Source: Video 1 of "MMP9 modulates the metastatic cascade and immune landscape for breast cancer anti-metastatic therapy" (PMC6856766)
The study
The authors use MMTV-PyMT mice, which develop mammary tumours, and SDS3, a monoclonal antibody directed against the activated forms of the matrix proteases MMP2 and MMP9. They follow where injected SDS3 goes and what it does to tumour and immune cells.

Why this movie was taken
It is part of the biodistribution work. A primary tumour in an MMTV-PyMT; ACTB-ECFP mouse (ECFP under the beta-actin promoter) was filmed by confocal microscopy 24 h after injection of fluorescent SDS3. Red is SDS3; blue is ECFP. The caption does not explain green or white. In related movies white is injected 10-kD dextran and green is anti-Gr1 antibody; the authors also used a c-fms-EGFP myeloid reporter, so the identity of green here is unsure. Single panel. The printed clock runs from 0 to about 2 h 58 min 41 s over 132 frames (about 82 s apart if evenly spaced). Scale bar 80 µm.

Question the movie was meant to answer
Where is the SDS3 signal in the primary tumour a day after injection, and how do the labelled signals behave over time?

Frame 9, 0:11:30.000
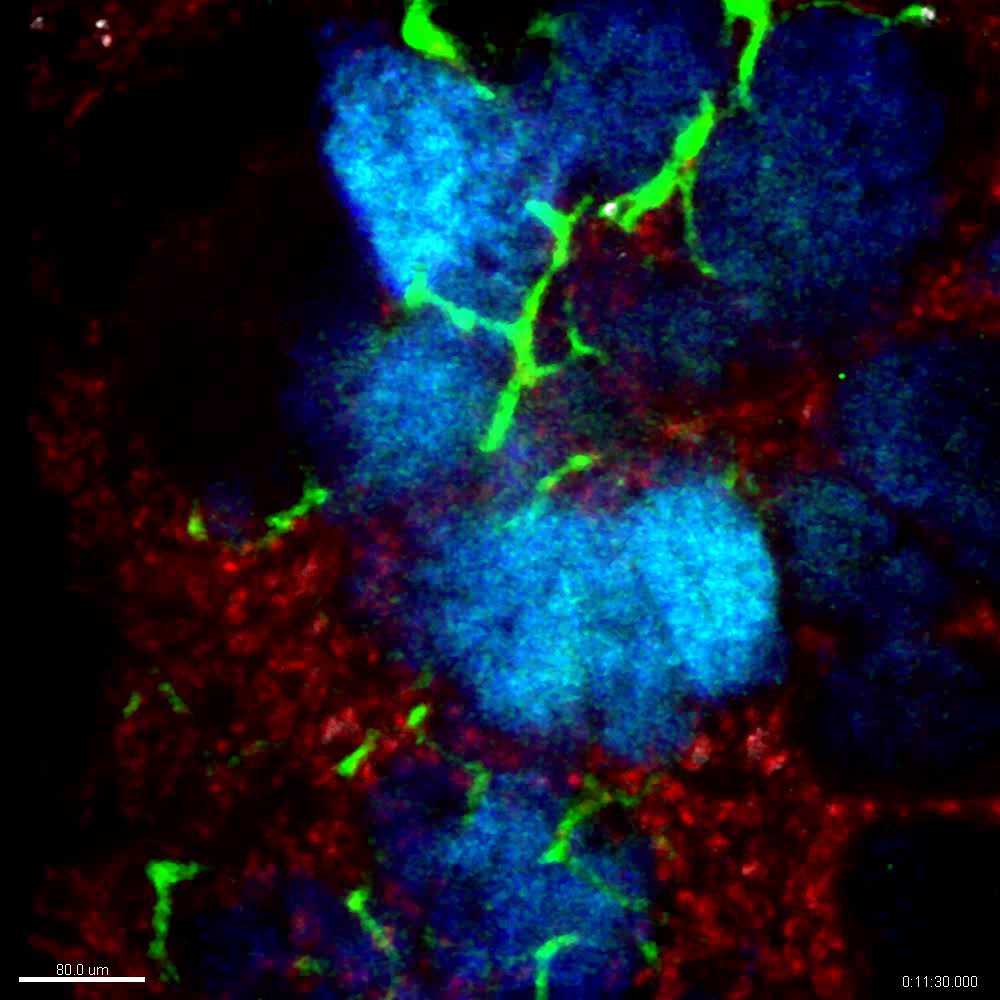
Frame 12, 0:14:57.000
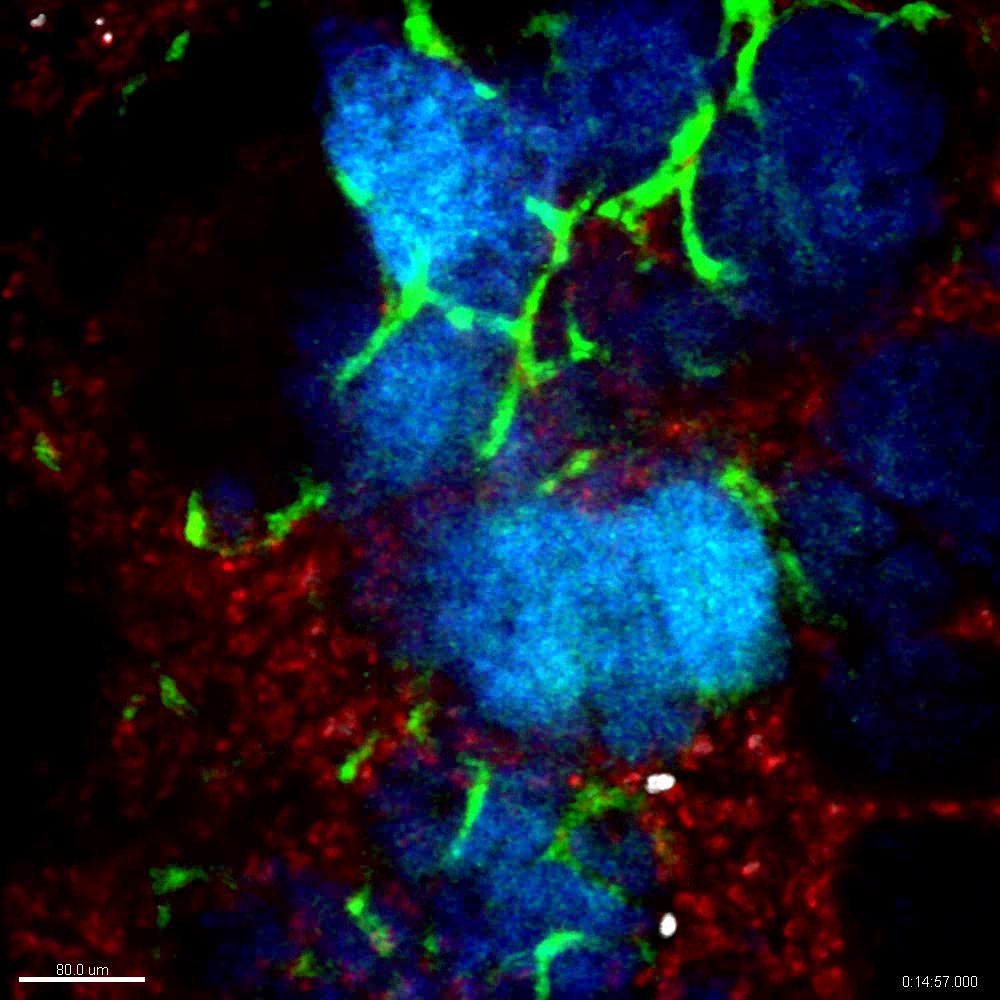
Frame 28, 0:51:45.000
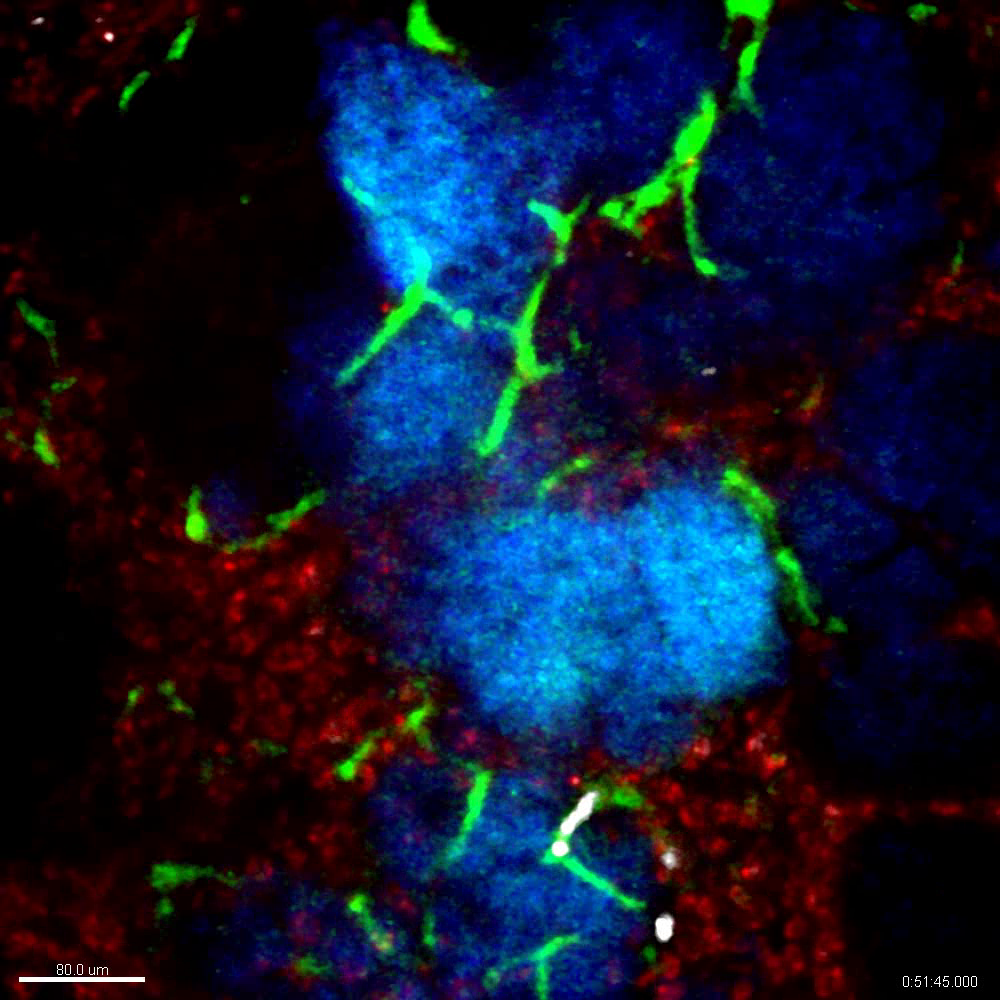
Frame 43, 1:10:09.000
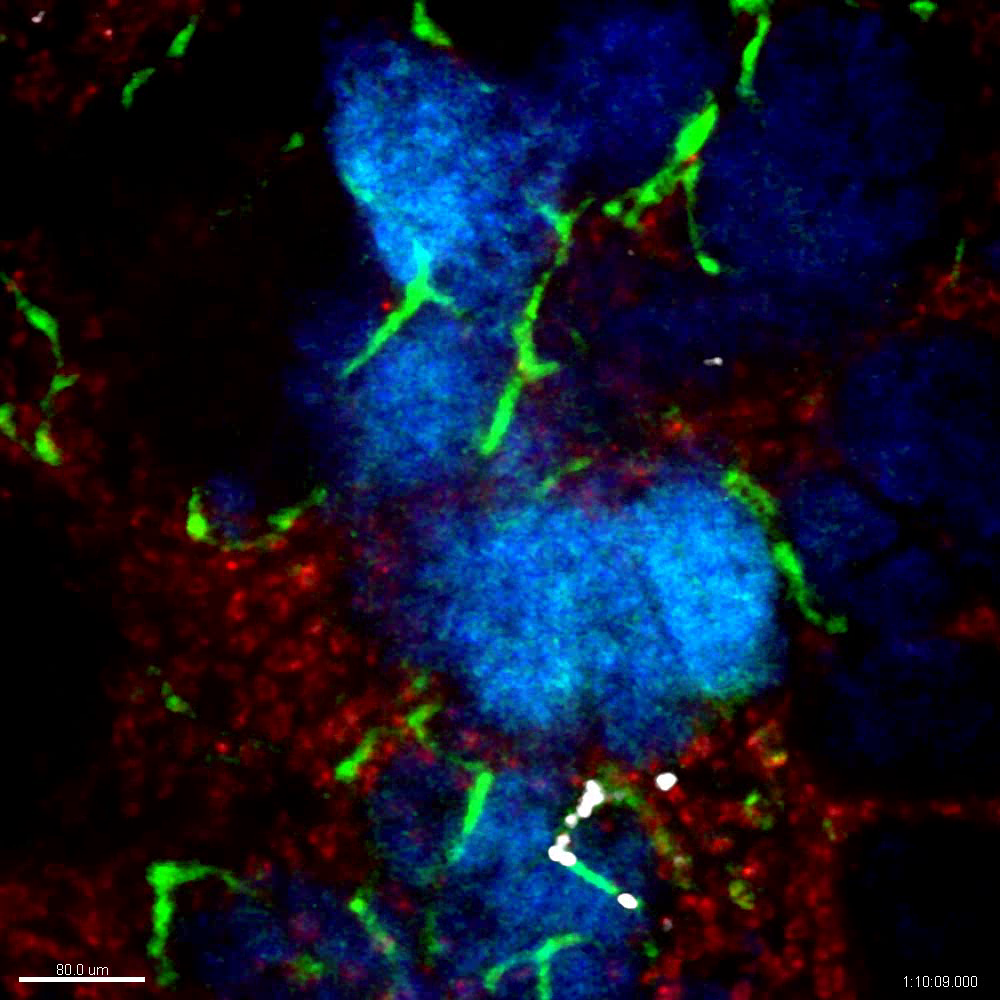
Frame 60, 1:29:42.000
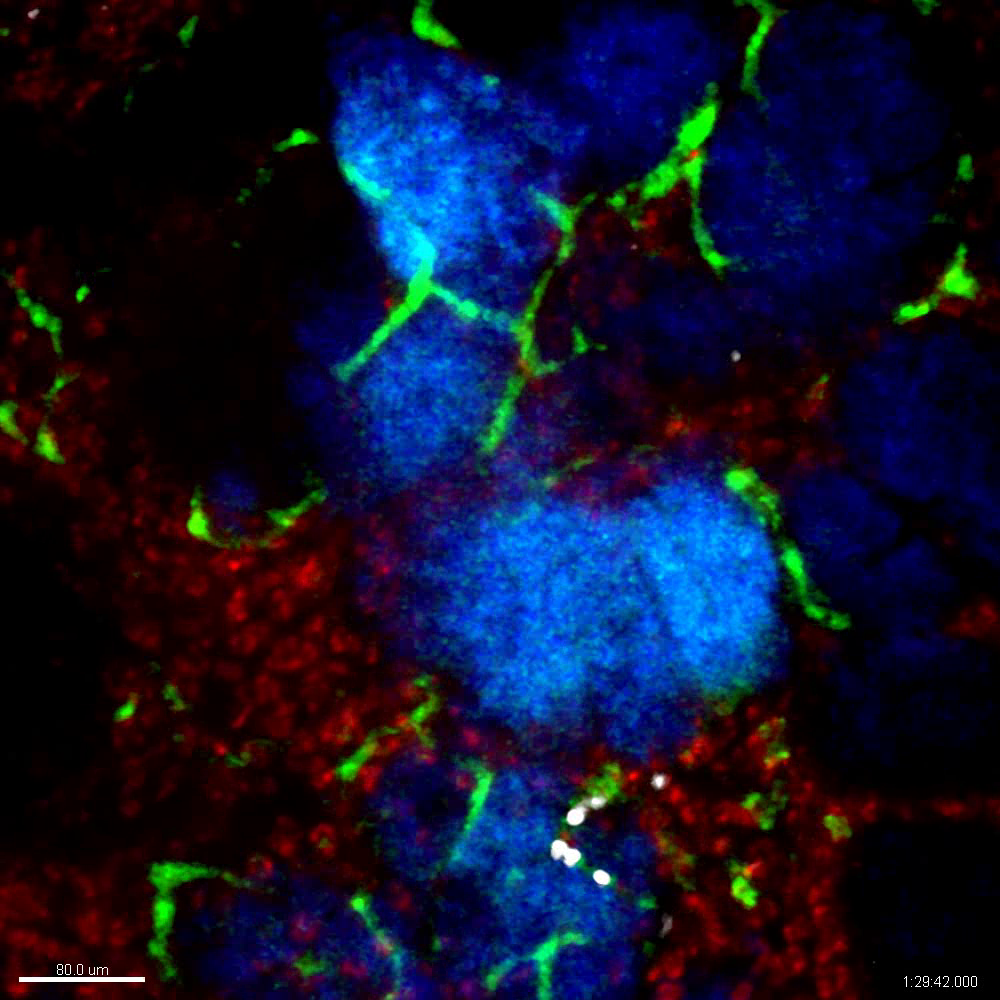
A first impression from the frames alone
Blood tracer builds up in only one SDS3-rich stromal territory, beside the vessel with the heaviest leukocyte-sized traffic. Frames show that granular clumps beside the lowest nest gain tracer from about 0:30 and stay bright to the end while vessels fade. The larger SDS3-rich stroma on the other side keeps similar antibody clumps but gains no comparable granular tracer. SDS3-positive stroma is therefore not sufficient for uptake. Established knowledge: phagocytes take up leaked macromolecules, and tumour vessels leak focally. Inference: this is a local leak, possibly linked to the repeated cell arrest in the adjoining vessel, feeding phagocytes that also took up SDS3. A difference in macrophage type or tracer supply could also explain the asymmetry.

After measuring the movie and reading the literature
Dextran uptake is patchy in tumour stroma
In one tumour field, 10 of 63 antibody-bright spots on one side of the tumour nests slowly gained an injected blood tracer and kept it, against 2 of 79 on the other side; they are probably scavenger cells, but why one side is favoured was not shown, and the white blood cells crowding the nearby vessel do not explain it.

First, what came out against the claim or could not be tested. The proposed link to leukocyte arrest failed its spatial test: dextran gain in SDS3 peaks rises with distance from the Gr1-crowded vessel (rho +0.33; 0 of 22 peaks within 40 µm, 9 of 21 at 40-80 µm), although two clumps at 7 and 20 µm do gain. 'Only one territory' is false in the strict sense: a double-positive clump between the nests also gains and keeps dextran, and the far left has 2 of 24 new positives. Macrophage markers, z-stacks and leukocyte depletion do not exist for this movie, so cell identity and cause are untested.

What is seen: beside the lowest nest, 10 of 63 SDS3 peaks become newly dextran-positive, against 2 of 79 in the broad left stroma. The paper's figure names the dyes: 70-kD dextran injected on stage, and Gr1+ cells. The clumps are SDS3-positive from the start, stay in place, gain dextran from near zero over roughly the first hour and a half of the clock, and keep 77-94% of their maximum to the end, while upper vessels lose most of theirs. Left tracer-positive pixels fall to 0.9%. Thus SDS3 positivity was not sufficient for visible dextran uptake in this field and time. That is unsurprising: SDS3 had 24 hours, dextran under three, and display clipping may hide weak uptake.

The likeliest reading is uptake by stromal phagocytes; the authors say the same of double-positive cells in Video 8. Why one side is favoured stays open. In Video 8 late granular uptake rises with early local dextran (rho 0.65), but equally with SDS3 (rho 0.66), over 139 tiles. This corrects a first impression from hand-chosen boxes, in which an SDS3-rich flank lagged behind tissue near dense vessels. In Video 1 the right stroma itself holds less in-plane vessel tracer than the left (0.13% v 3.1% of pixels); it is richer only if the nest vessel is counted. So a local leak is plausible but not shown; a different phagocyte state or an out-of-plane vessel fits too.

The nearest known result is the source paper's own report of SDS3 and dextran in the same cells, with patchiness visible in Fig S3B. Focal tumour leaks, with and without neutrophils, are also in print (PMC10674452). What remains new is a count and time course from one field of one movie: a small new case of known behaviour.

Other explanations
1) Different phagocyte state or subset on the right: fits the small positive minority (10 of 63) and the lack of higher in-plane supply in the right stroma; no subtype marker, untested. About 0.25.
2) Gr1+ arrest opens the adjoining vessel and feeds the clumps: timing fits loosely (white cells fill it from about f12 to f60, tracer rises f25-65), but the place test came out against it: gain INCREASES with distance from the Gr1 track (rho +0.33, p=0.007); gain >25 in 0 of 22 peaks within 40 µm, 9 of 21 at 40-80 µm, 1 of 20 beyond; positive v negative distance p=0.74. Two clumps at 7 and 20 µm do gain (685,860: 11 to 66; 691,881: 2 to 54), so it is not zero. One vessel, no depletion or adhesion block. About 0.05.
3) Slow-filling or drifting capillaries: real elsewhere (824,384; far left), smooth, elongated and mostly fading; right clumps are granular and persist. No z-stack. About 0.08.
4) Artefact: red bleed-through excluded (green from 0 in already red clumps); display clipping could hide weak uptake on the left, so left means 'below display'.
5) Left stroma poorly perfused: weakened, its in-plane vessels fill from frame 9.

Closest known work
Nearest: PMC6856766 (source, opened): reports SDS3+ dextran+ cells taken as macrophages and shows patchiness in S3B/Video 8. Left as new: only the counted side difference and time course in Video 1.
PMC10674452 (opened): 4T1 tumours, focal leakages with and without neutrophils, nanoparticle uptake by tumour-microenvironment cells; differs in tracer, and it saw neutrophils cross the wall.
PMC5946803 (not opened; title and abstract opening only): perivascular macrophages at tumour vessels.
PMC3332002, PMC2562195, PMC4560669 were tried from memory and could not be opened; no claim rests on them.

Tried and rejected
Drift (local shift 3.4 px or less); bleed-through; white cells counted as green (channel minimum subtracted); threshold choice (right excess at 15-60); leukocyte-vessel gradient (reversed); strict single territory (rejected); my own earlier reading that Video 8 uptake follows vessels and not SDS3 (rejected by the tile test; it came from chosen boxes). First difference map ran out of memory, rerun in a check.

